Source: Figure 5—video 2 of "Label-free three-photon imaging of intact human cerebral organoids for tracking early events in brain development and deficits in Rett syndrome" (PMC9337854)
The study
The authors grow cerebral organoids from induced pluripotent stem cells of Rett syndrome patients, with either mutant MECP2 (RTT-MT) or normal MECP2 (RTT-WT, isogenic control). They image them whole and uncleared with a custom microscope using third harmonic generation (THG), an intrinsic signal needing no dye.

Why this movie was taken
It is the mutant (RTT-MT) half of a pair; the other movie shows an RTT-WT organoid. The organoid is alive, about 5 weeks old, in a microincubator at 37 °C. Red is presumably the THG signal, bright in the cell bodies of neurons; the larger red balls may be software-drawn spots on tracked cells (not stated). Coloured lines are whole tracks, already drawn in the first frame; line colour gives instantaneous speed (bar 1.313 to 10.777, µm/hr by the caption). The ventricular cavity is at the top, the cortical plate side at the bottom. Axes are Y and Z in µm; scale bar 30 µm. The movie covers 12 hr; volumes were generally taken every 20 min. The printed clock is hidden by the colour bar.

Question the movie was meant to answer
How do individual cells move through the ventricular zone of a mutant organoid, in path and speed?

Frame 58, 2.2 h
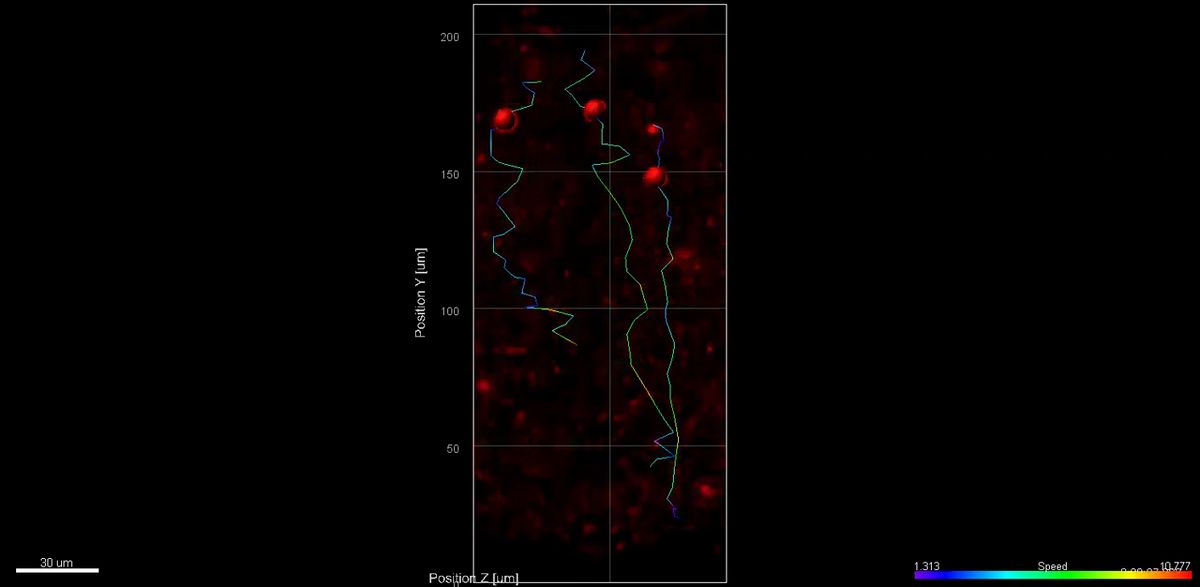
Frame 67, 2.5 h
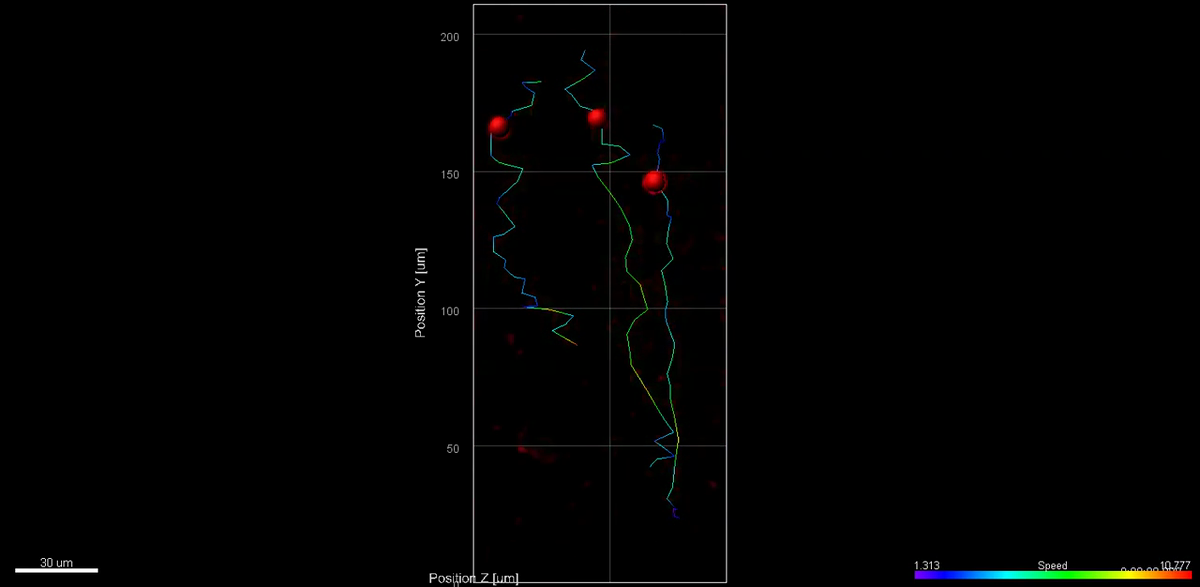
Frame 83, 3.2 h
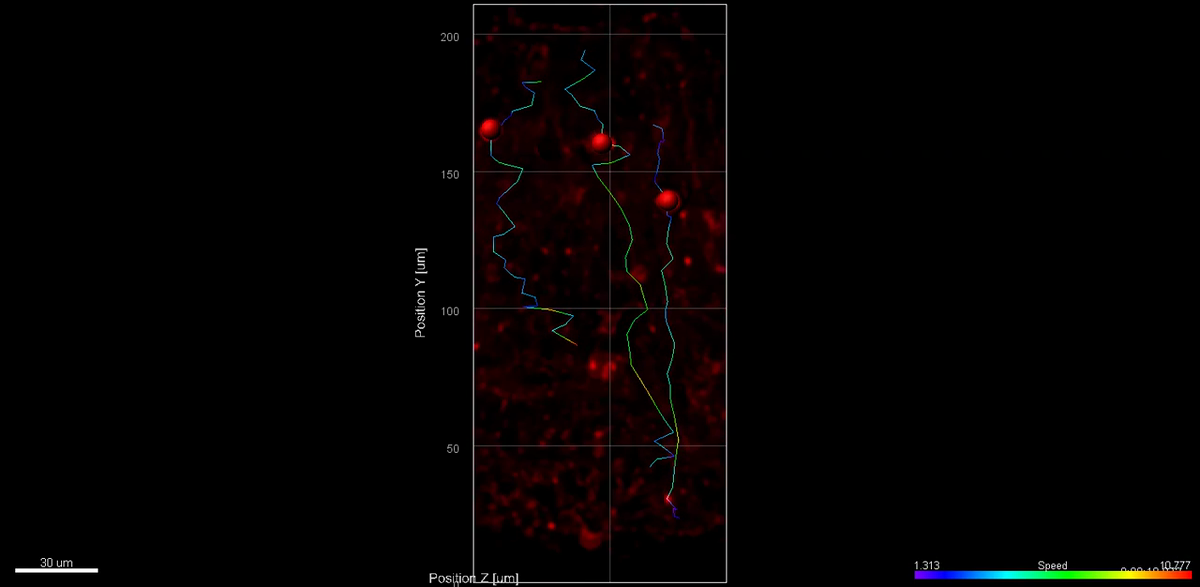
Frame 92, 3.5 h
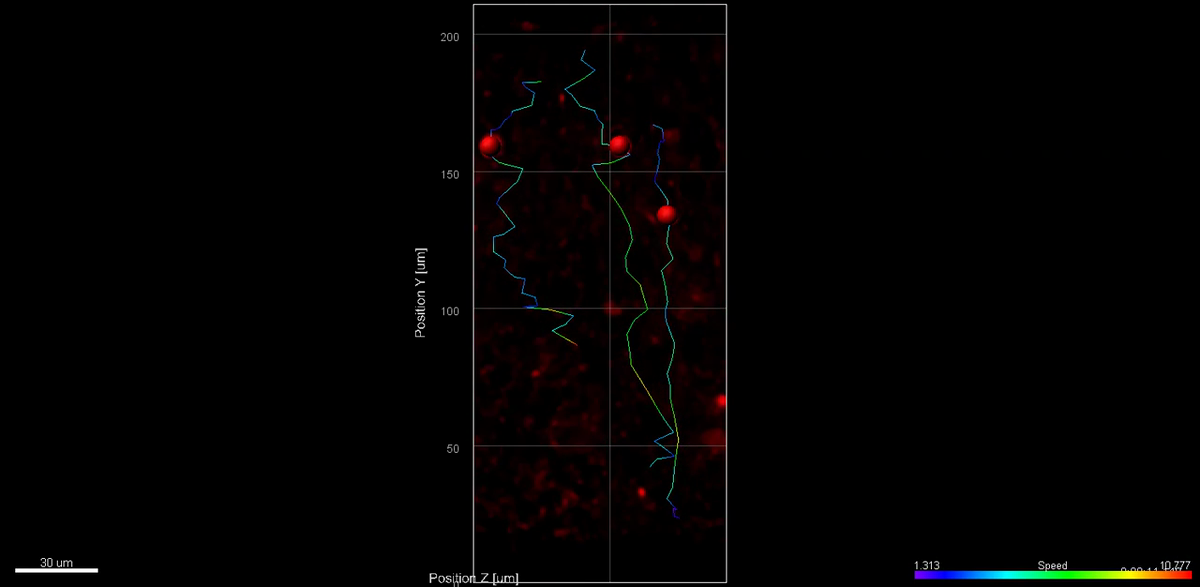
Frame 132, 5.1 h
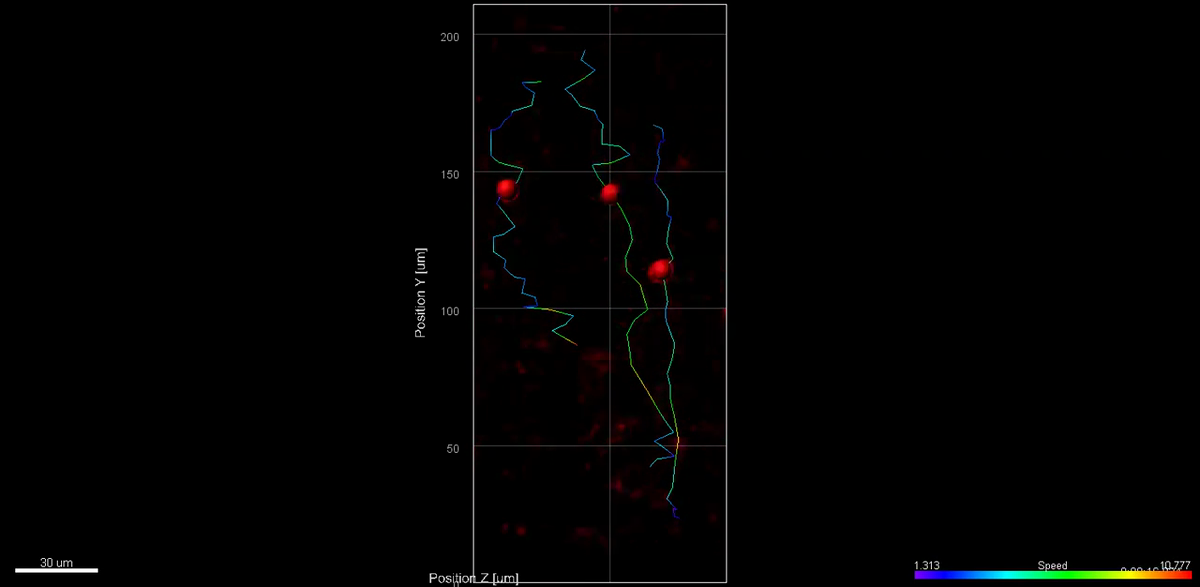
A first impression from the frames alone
Redisplayed surroundings seem to return only one ghost of a tracked cell. Seen: a compact body returns at the straighter cell's starting point at 2.2, 4.4, 6.6 and 8.9 h, with the rest of the 0.0 h arrangement. The notes call it that cell's own redisplayed starting image. But no comparable body returns at the starting points of the middle or winding cells. When the 0.3 and 0.7 h arrangements return (for example 4.8 and 5.1 h), I see none at the straighter cell's positions from those times. Inference: a plain replay of seven volumes should return every tracked body. Either most tracked bodies were dim, masked or not in the replayed signal, or the returning body is a different cell that lay at the track's start. This weakens both the own-image reading and the case that each track follows a THG-bright cell.

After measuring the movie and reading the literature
Tracked cells are missing from the replayed background
The background of this mutant-organoid movie is seven pictures shown over and over, but at the 21 places where the three tracked cells sat during the first seven, only one bright spot comes back, so the movie is not a plain replay and its background is not a continuous 12-hour record.

The raw volumes could not be reached, so how this movie was put together is untested. What follows is what the pixels show.

The movie should show three neurons crossing the ventricular zone of one living mutant organoid, with the surrounding tissue changing gradually. Instead the background is seven pictures in turn: each returns every seventh block with zero shift, while neighbours in the loop are nearly unrelated. The order breaks down only after block 33.

The first reader asked why, in a replay, only one tracked cell returns. I tested all 21 places where the three cells sat in the first seven volumes. One has a body when its background comes back: the straighter cell's start, in four of four repeats. The other 20 do not. Fixed untracked bodies are found by the same measure, so it is not blind. The observation is confirmed.

The interpretation is half right. Dim cells are not the reason: the paper's Fig. 5A, with circles in place of balls, shows all three bright at 0 min. For the same reason the missing ghosts do not show that tracks follow nothing. The first reader's other option, that tracked bodies are not in the replayed signal, fits. Untracked bodies support it: of 20, six replay faithfully, but eight come and go over the same background, five of them clearly. One at (132,221) is absent in a well-lit showing and strong in a much dimmer one. A red rim around each ball is brighter than the replays in 100 of 107 cases, against 17 of 98 at mirrored places without balls. Some of that rim may be ball shading, and its rise with time is unexplained.

The WT movie gives one check only: its last block resembles block 1, three fixed bodies recur, and none of six tracked positions reaches the body threshold, though one is moderately bright. In Fig. 5A the 120 and 720 min mutant panels share fixed specks by eye.

The single ghost stays unresolved. It is smaller than the cell and about 2-3 µm off its centre, so it may be a separate speck, a remnant, or less likely the cell itself. Two hits in 107 positions is within chance.

A separate tracking channel is ordinary practice (PMC8634123), so no intent can be read from this. The paper does not mention the recurrence in the passages or in the figures that show the experiment. This is an artefact of display or assembly in this movie: its background should not be used as evidence about the tissue. The raw volumes without markers would decide the cause.

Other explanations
1. Plain replay of seven unaltered volumes with balls drawn on top: rejected (<3%). It predicts 21 of 21 returns; 1 of 21 seen. It also forbids the five clear on/off bodies.
2. Tracked bodies dim at the start: rejected (<5%); 3 of 3 bright at 0 min in Fig. 5A.
3. Seven fields imaged in rotation and interleaved: about 8%. It would allow untracked bodies to come and go and cells to leave. Against: zero shift over 9 h and the same fine specks, while WT volumes fall from 0.20 at one step to 0.07 at two (part of the one-step value may be video residue); smoothly joined tracks across unrelated fields; Fig. 5A bodies on every panel.
4. The ghost is exactly the straighter cell's own 0.0 h image: about 25%. For: within one cell radius at the track start. Against: small, off-centre.
5. A separate fixed body, there by chance or picked up by the tracker: about 50%. For: a second fixed body at (131,187), visible before the cell arrives, lies by the same cell at block 8. Against the tracker version: 2 hits of 107 is within chance.
6. A remnant left after removing the cell: about 25%, untested.

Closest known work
Nearest: PMC9337854 (source, opened): same data; reports tracked THG-bright cells, not the recurrence or the missing bodies. 
PMC8634123 (opened at passages): organoid-fusion slices every 20 min, Imaris Spots run on a probability-map channel merged with raw data, non-moving tracks removed. Same: a tracking channel separate from the raw image is ordinary practice. Differs: no recycled background described. 
PMC10948410 (opened at passages): review that repeats the migration result without comment on this. 
Left as new: only a data-display observation about this movie, no biology. Searches for a correction or for repeated-frame work returned nothing closer.

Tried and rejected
Rim texture repeating by phase: none (mean correlation -0.07 same, -0.02 different phase). Rim brightness tied to background: none (rho -0.10). Mis-aligned replay hiding ghosts: no, best shift zero. Tracked positions picking up fixed bodies over the whole movie: 2 of 107, within chance. Seven-step loop in WT: absent. Middle cell's ghosts lost to my crop: no, 0 of 4 in the full frame.

